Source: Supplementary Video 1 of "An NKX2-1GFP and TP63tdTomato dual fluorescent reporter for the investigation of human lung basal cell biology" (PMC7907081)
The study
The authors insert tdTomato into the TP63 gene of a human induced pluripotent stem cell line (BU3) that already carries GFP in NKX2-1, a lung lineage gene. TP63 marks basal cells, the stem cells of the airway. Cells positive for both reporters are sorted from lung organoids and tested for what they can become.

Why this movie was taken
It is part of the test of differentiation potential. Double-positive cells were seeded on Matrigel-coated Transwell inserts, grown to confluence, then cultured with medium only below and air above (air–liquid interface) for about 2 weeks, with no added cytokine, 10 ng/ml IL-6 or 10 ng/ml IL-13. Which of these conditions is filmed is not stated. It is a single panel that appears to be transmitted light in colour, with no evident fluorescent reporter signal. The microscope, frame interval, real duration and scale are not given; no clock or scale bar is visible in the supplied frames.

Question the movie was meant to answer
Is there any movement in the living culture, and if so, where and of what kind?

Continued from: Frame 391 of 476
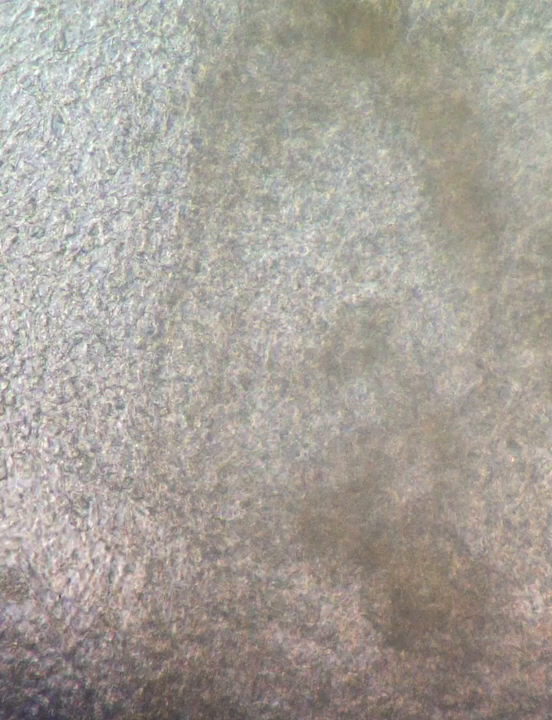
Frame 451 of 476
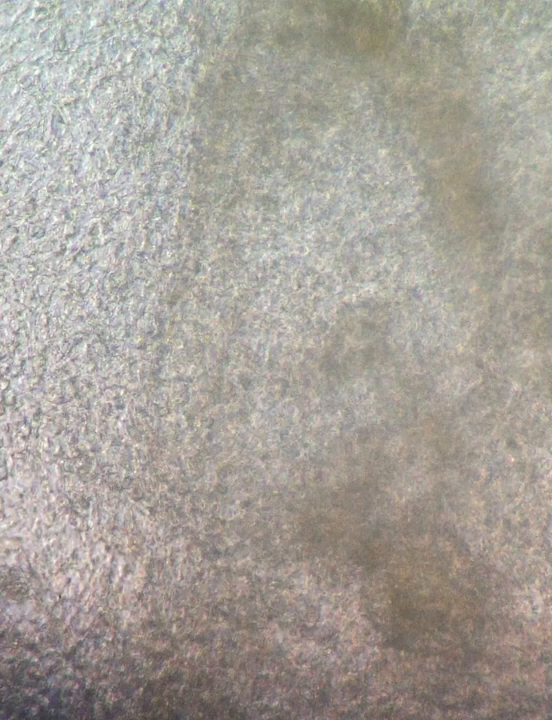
The central patch's pulsing builds to one of its strongest bursts in the second half of this interval, then falls away. The leading rounded body passes into the patch's fringe, and the two behind it keep drifting on parallel tracks. The cells keep their places and neighbours, and the dense patches hold their borders. The compact dark body beside the lower patch looks softer now, but the grain around it softens too and nothing moves away, so this is probably image encoding rather than a cell being shed.

In mature airway epithelium, planar cell polarity and the shared fluid align neighbouring ciliated cells, so their strokes can pass across the sheet as waves. The patch instead rises and falls as one, with no travelling wave that can be made out. That fits a cohesive clump being rocked, by cilia beneath it or by motion of the whole fluid, better than a well-ordered ciliated surface. Working ciliated cells remain neither shown nor excluded.

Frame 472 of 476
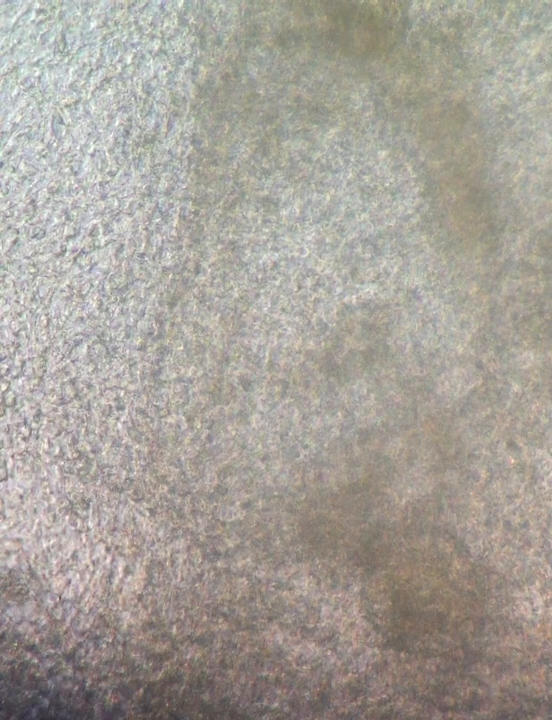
The central patch's pulsing weakens again while the rounded bodies keep drifting. In the last few frames of this interval the whole field begins to shift: cells, patches and specks move together by far less than the blurred width of one of the bodies, so this is a jolt of the dish or camera, not cell movement. Within the sheet the cells keep their neighbours, and the compact dark body that looked softer at frame 451 is distinct again with the bright point beside it, which supports an encoding effect over shedding.

The movie so far shows a cohesive sheet, one patch that pulses in bursts, and bodies carried past it in fluid that rocks with the same rhythm. That the set-up can be jolted makes vibration a more credible cause of the shared rocking. Local ciliary beating could contribute, but showing it would need higher magnification, a known frame rate, an isolated microscope and a ciliary marker.

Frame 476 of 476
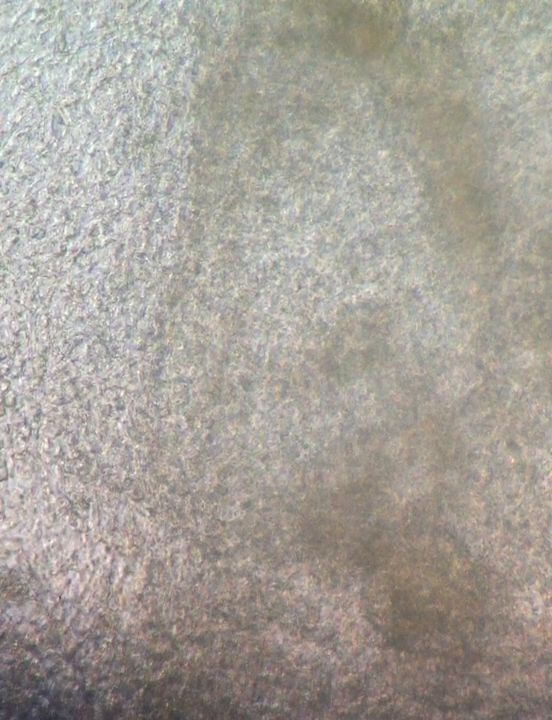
The whole culture is jolted during these last five consecutive frames: sheet, patches and specks shift together and partly back, so no cell moves relative to its neighbours. The rounded cells, the elongated outlines near the sheet's lower edge and a pale cluster of small domes, probably swollen or protruding cell tops, keep their shapes. The central patch's pulse cannot be separated from the jolt, so this short run does not test for beating.

The movie ends with movement established but its source unsettled. The double-positive cells' sheet is still; one dense patch has pulsed in bursts every four to five frames, and rounded bodies have drifted toward it while rocking at its rhythm. Cilia could do this, but a rhythm shared with distant bodies, and faintly with the whole sheet, also fits fluid rocked by vibration. Whether the basal cells made working ciliated cells is neither shown nor excluded, and the cytokine condition cannot be inferred.

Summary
TP63-positive basal cells renew the airway lining and give rise to secretory cells and multiciliated cells, whose dynein-driven cilia move mucus. Here, cells sorted from iPSC-derived lung organoids formed a confluent, tightly packed epithelium. From frame 1 to 476 its cells kept their places and neighbours, and the lower dense patches, the dark speck and the compact dark body stayed put. Two movements occurred over this still sheet. The small central dense patch pulsed every four to five frames, in bursts: strong in frames 1–110, 151–180 and 211–235, almost quiet at 300–330, and strong again at 421–450. Three out-of-focus rounded bodies, probably shed cells or mucus, drifted steadily in parallel from the clear side toward the patch, by about a third of the largest body's blurred width per 30 frames. They rocked along their path at the patch's rhythm. From frame 470 the whole field was jolted. Real times are unknown; at 30 frames per second the movie would last about 16 seconds and the pulsing would be about 6 to 7.5 per second.

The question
Yes, there is movement: a rhythmic pulsing confined to the central patch, and one-directional drift of rounded bodies in fluid outside the plane of the cells. The rhythm is close to the median of 8 beats per second in healthy iPSC-derived airway cultures [PMC10252476], if the frame rate is 30. The movie does not prove that cilia cause it. The patch moves as one without a travelling wave, distant bodies rock with it at a fixed lag, and the sheet itself shifts minutely with them, so vibration of the fluid acting on loosely held material explains the rocking at least as well. The drift kept its speed when the patch was almost quiet, so it does not depend on the patch. Consecutive pairs such as 30–31 and 240–241 are poor tests, because the image is redrawn there. Sparse or faint beating elsewhere is not excluded. Whether the sorted cells made working ciliated cells stays open, and the cytokine condition cannot be inferred.

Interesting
1. The central patch pulses in bursts, while the lower dense patches do not. I am confident of the rhythm, but not of its source. It could be a ciliated cluster, a mucus clump rocked by cilia beneath it, or a loose clump rocked by vibration. High-speed filming on an isolated stage, a repeat after stopping ciliary beating, and acetylated tubulin and FOXJ1 staining of the same field would separate these.

2. The rounded bodies drift in parallel at constant speed, whether or not the patch pulses. I am confident of the drift. It could be ciliary transport in apical fluid, or passive flow of apical fluid or of the medium under the membrane. Focusing on the bodies, adding fluorescent beads to the apical side and filming again after an apical wash would tell which.

3. Cells near the sheet's lower edge look more elongated than the rounded cells elsewhere. They might be stretched, flattened or squamous-like, or a fold or tilted surface seen at an angle. Confidence is low. Staining for ZO-1, KRT5 and involucrin, with a focus series, would test this.

